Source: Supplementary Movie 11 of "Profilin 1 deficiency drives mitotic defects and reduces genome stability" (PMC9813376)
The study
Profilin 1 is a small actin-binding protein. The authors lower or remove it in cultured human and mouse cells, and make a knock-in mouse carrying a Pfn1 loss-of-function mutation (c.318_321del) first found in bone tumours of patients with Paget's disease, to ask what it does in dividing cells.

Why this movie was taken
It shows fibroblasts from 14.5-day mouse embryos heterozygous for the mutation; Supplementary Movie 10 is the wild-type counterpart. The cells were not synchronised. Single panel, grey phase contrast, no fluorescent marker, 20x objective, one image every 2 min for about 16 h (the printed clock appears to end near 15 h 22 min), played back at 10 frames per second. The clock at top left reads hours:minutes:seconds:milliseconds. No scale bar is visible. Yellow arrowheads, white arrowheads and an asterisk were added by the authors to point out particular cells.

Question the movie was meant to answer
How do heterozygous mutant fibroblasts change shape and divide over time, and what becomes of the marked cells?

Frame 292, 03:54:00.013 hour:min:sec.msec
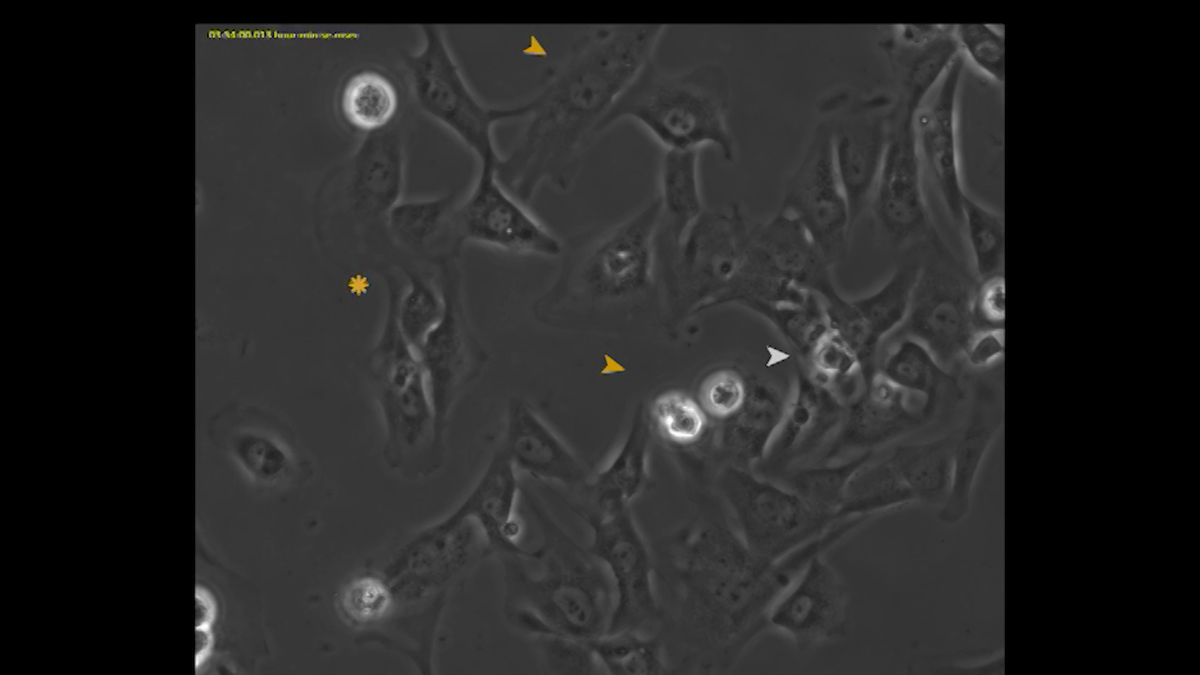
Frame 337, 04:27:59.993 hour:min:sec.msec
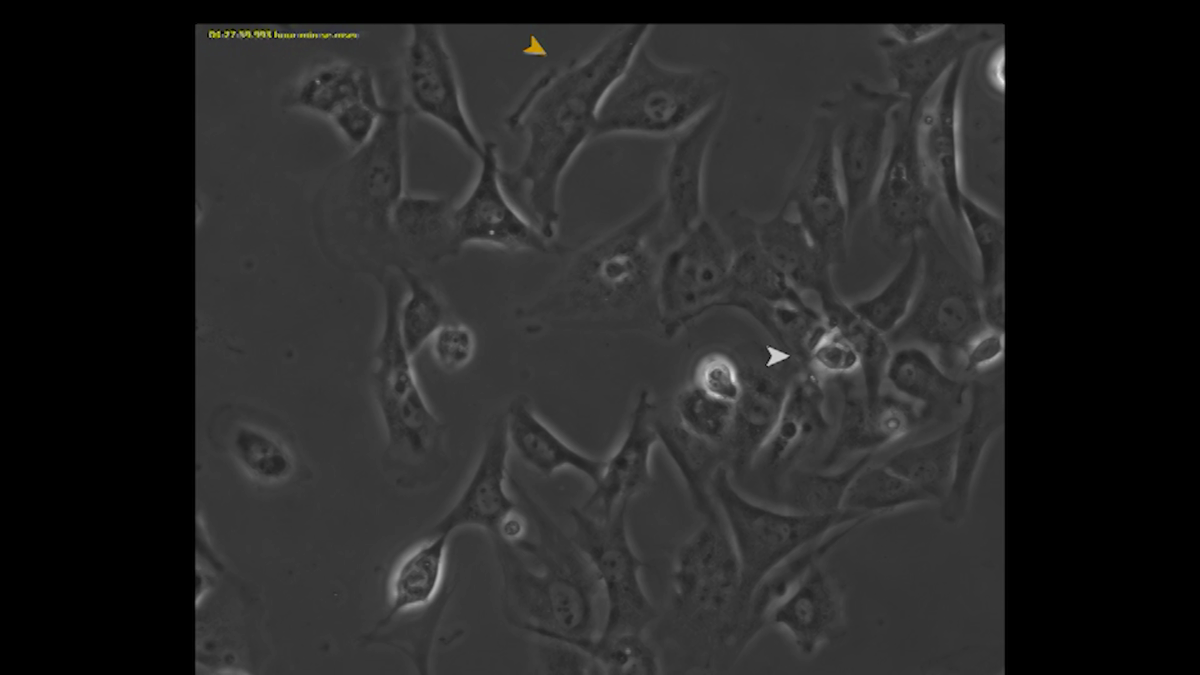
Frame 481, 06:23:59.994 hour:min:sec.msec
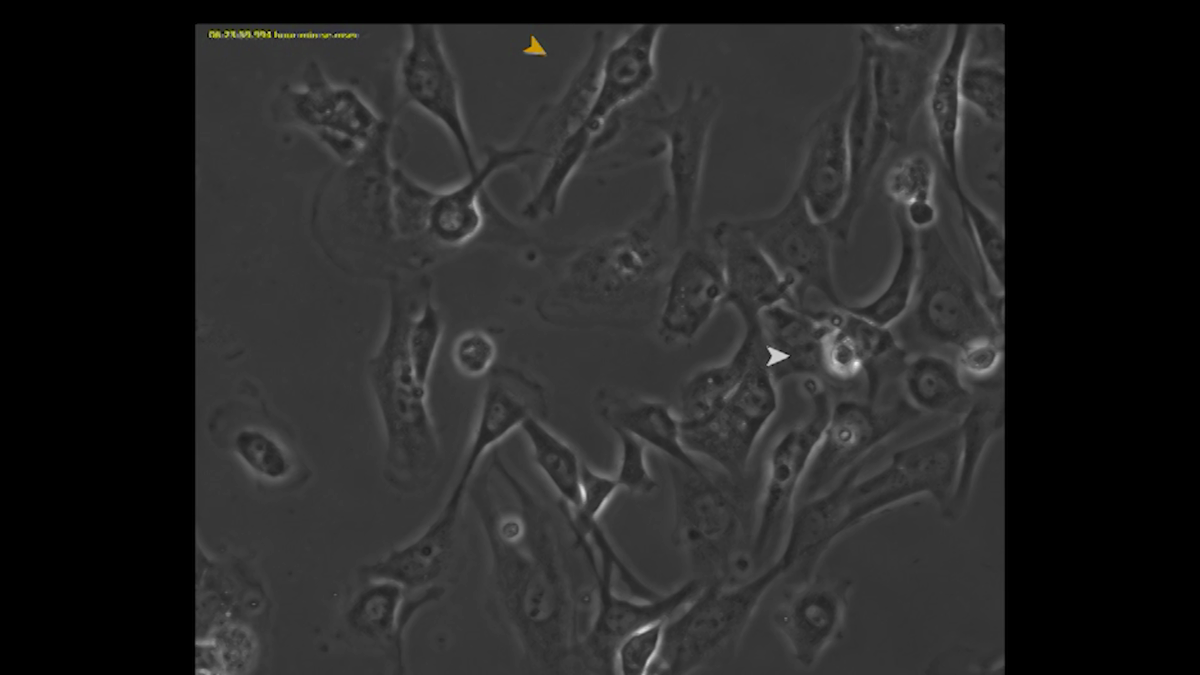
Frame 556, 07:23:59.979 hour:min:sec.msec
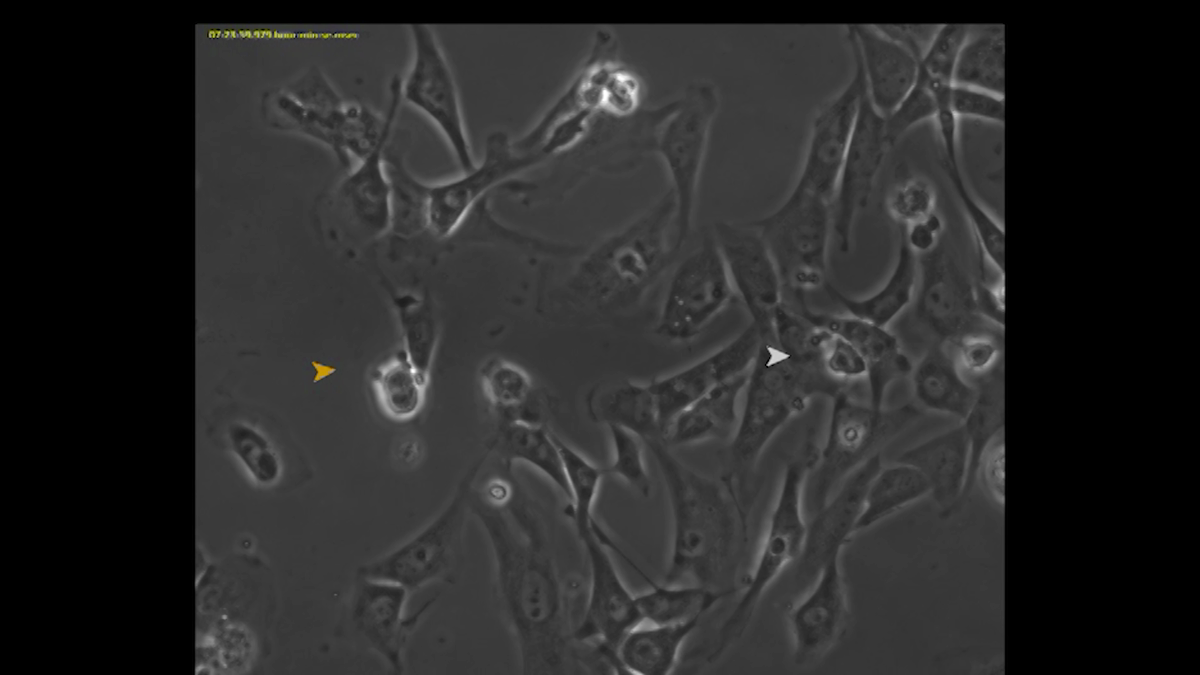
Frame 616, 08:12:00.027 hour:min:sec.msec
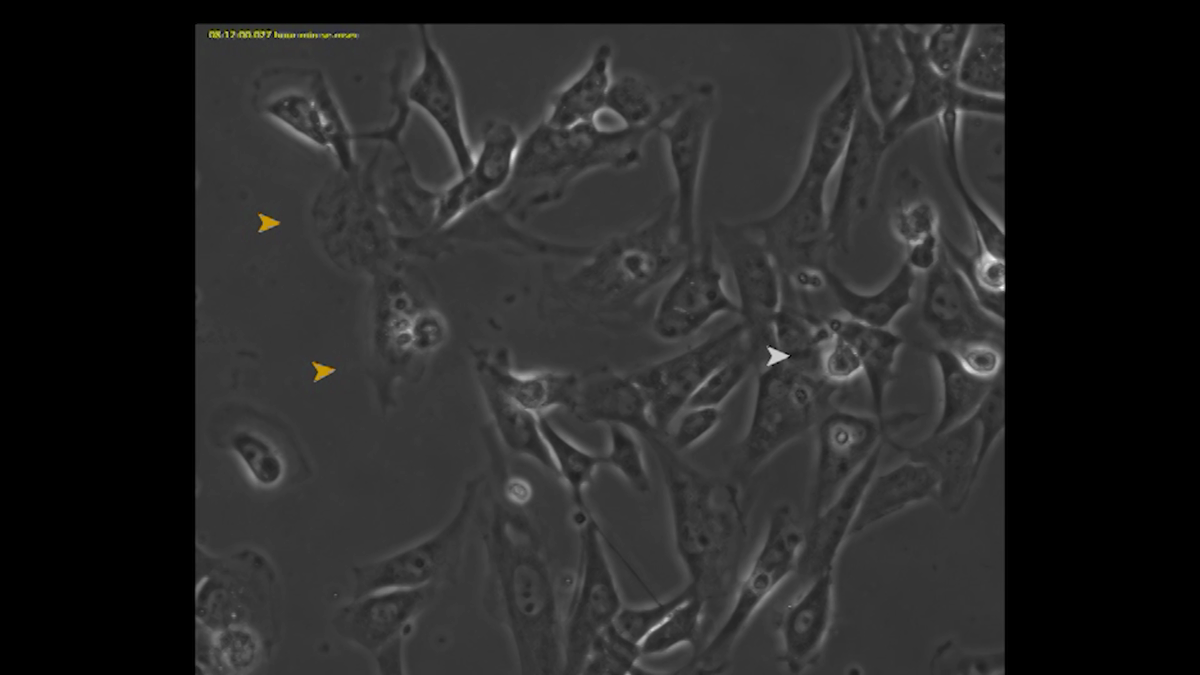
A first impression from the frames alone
Two of the three products of the asterisk division round up again hours later and keep granular centres. Frames: the flat third product lets go at about 4:00-4:12, is a granular sphere until after 7:30, then spreads but keeps a raised granular centre. The narrow middle product rounds separately at about 7:50-8:12 and turns granular against its neighbour. The upper product instead stays as a thin sheet between neighbours for hours, with no clear nucleus. The notes treat these as separate events. Inference: all three may have unequal DNA or cytoplasm, with adhesion failing later in two, so an abnormal division may have delayed consequences that an early count of surviving products would miss.

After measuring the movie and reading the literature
Two of three daughter cells later died
In the single three-way division in this mutant mouse-cell movie, two of the three daughters spread normally and then, about 1.6 and 5.5 hours later, rounded up and abruptly collapsed into granular remains, which looks like death but whose cause is untested.

First, what could not be tested: there is one three-way division in the movie, none seen in the wild-type movie, and no DNA, adhesion or death marker. Cause is therefore open.

A heterozygous Pfn1 mutant fibroblast, marked with an asterisk, rounds up, blebs hard and comes apart into three bodies at about 2 h 38 min. All three settle and flatten.

The lower product stayed flat for about 80 minutes, then pulled in its edges and became a bright sphere. Its halo vanished within about one image at 4 h 17 min and it became granular. The middle product lived longer; at 6.7-7.6 h it is a slim cell with a visible nucleus. It retracted at about 7 h 46 min, stayed bright for some 22 minutes, and lost its halo in one step at about 8 h 9 min. The upper product stayed flat where it could be followed. So 2 of 3 products round late.

One part of the first description is wrong. The lower sphere never spreads again: another cell moves up to it, and the apparent 'spread cell with a granular centre' is that cell with the remains attached. A passing cell later carries it leftwards, and the second body is pulled off the two-nucleus neighbour. Both stay granular to the end. The simplest inference is death, because abrupt loss of phase signal at membrane rupture is a published mark of it.

Whether the abnormal division caused it is unresolved. For: two of three siblings were lost, while five two-way mutant divisions showed no late rounding over about 1.4-2.5 h, and three wild-type divisions gave flat daughters where followed, two of them for nearly 5 h. Against: the mutant follow-up is shorter than the middle product's delay and some daughters leave the view. An unmarked large cell that did not divide in the preceding 5.8 h died with the same 21-minute rounding and one-step collapse. Other cells die in both genotypes. Another cell, near one marked for failed cytokinesis, rounded again and then re-spread, so late rounding is not by itself death.

The passages read in the paper name the division but not its aftermath; they mention dead cells in knock-out cultures and say most abnormal mitoses gave viable daughters. Fig. 6 does not address it. Frequent death after multipolar division is already known in cancer cells. What remains is one example of a known kind, and a caution about scoring viability too early.

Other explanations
1. Background death in primary fibroblasts, unrelated to the division. For: the unmarked undivided cell dies identically; at least one wild-type death. Against: two of three siblings. About 0.45 for at least one product.
2. Second attempt at mitosis or failed rounding (the paper's phenotype). For: rounding lasts about as long as mitosis; near the top of the field, at a cell marked for cytokinesis failure (361-421), a cell rounds again at 511-551 and then splits or blebs and re-spreads, so late re-rounding without collapse does occur (whether it is the same cell is unsure). Another cell rounds for over 2 h, blebs at 157-175 and flattens. Against: P1 and P2 never cleave or re-spread and collapse in one step. About 0.04.
3. Adhesion failure with living cells spreading again (first reading). Against: the spread sheets are other cells. About 0.03.
4. Crowding: P2 retracts (577-587) as the two-nucleus neighbour re-spreads alongside. Against: no such trigger for P1. About 0.15, for P2 only.
5. Focus, splice or brightness artefact. Against: neighbours unchanged; largest whole-frame jumps lie elsewhere; three collapses at three different times. Below 0.02.
6. Engulfment makes them granular. Against: collapse precedes carrying; P2's remains leave their first carrier. Contact is seen, internalisation is not. About 0.2 for transient uptake.
7. Wrong identity. Followed at 2-20 frame steps in the key intervals. About 0.03.

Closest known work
Nearest: PMC13267767 (opened): HCT116 lineages after genome doubling; daughters of multipolar segregation often die or arrest, the dying ones having received less chromosome; some survive. Same: siblings of a multi-way division with different fates. Differs: human cancer line, DNA-labelled, hundreds of cells. What is left as new: only one phase-contrast example in a Pfn1-heterozygous primary mouse fibroblast, with delays of about 1.6 and 5.5 h.
PMC9813376 (source, passages read): names the three-way division; mentions dead cells generally, not these products.
PMC2289843 (opened): multipolar mitosis gives near-random DNA content; cites that such cells rarely form clones.
PMC6721694 (opened): heat-induced multipolar divisions; fates of polyploid cells including apoptosis.
PMC6994697 (opened): label-free signature of death; quantitative phase imaging, treated lines.
PMC5712531 (abstract only): fibroblasts can clear dead cells; here only attachment is seen.

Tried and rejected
- Automated bright-cell tracking to compare genotypes: a check returned nothing; at the mutant threshold the detector gave 44 tracks in mutant but 3 in wild type, missing visible wild-type mitoses, so its counts were not used; a lower threshold recovered them with debris.
- 'Re-spreading' of P1: rejected.
- Sealed engulfment: not supported.
- P3 lacking a nucleus: undecided.
- Death signature unique to abnormal divisions: rejected by the unmarked cell.
- Linking the bright granular cell at 727-801 (upper left) to the earlier division there (301-325): identity not continuous between crops, not counted either way.
- Equal-length follow-up of all two-way daughters: not achieved.

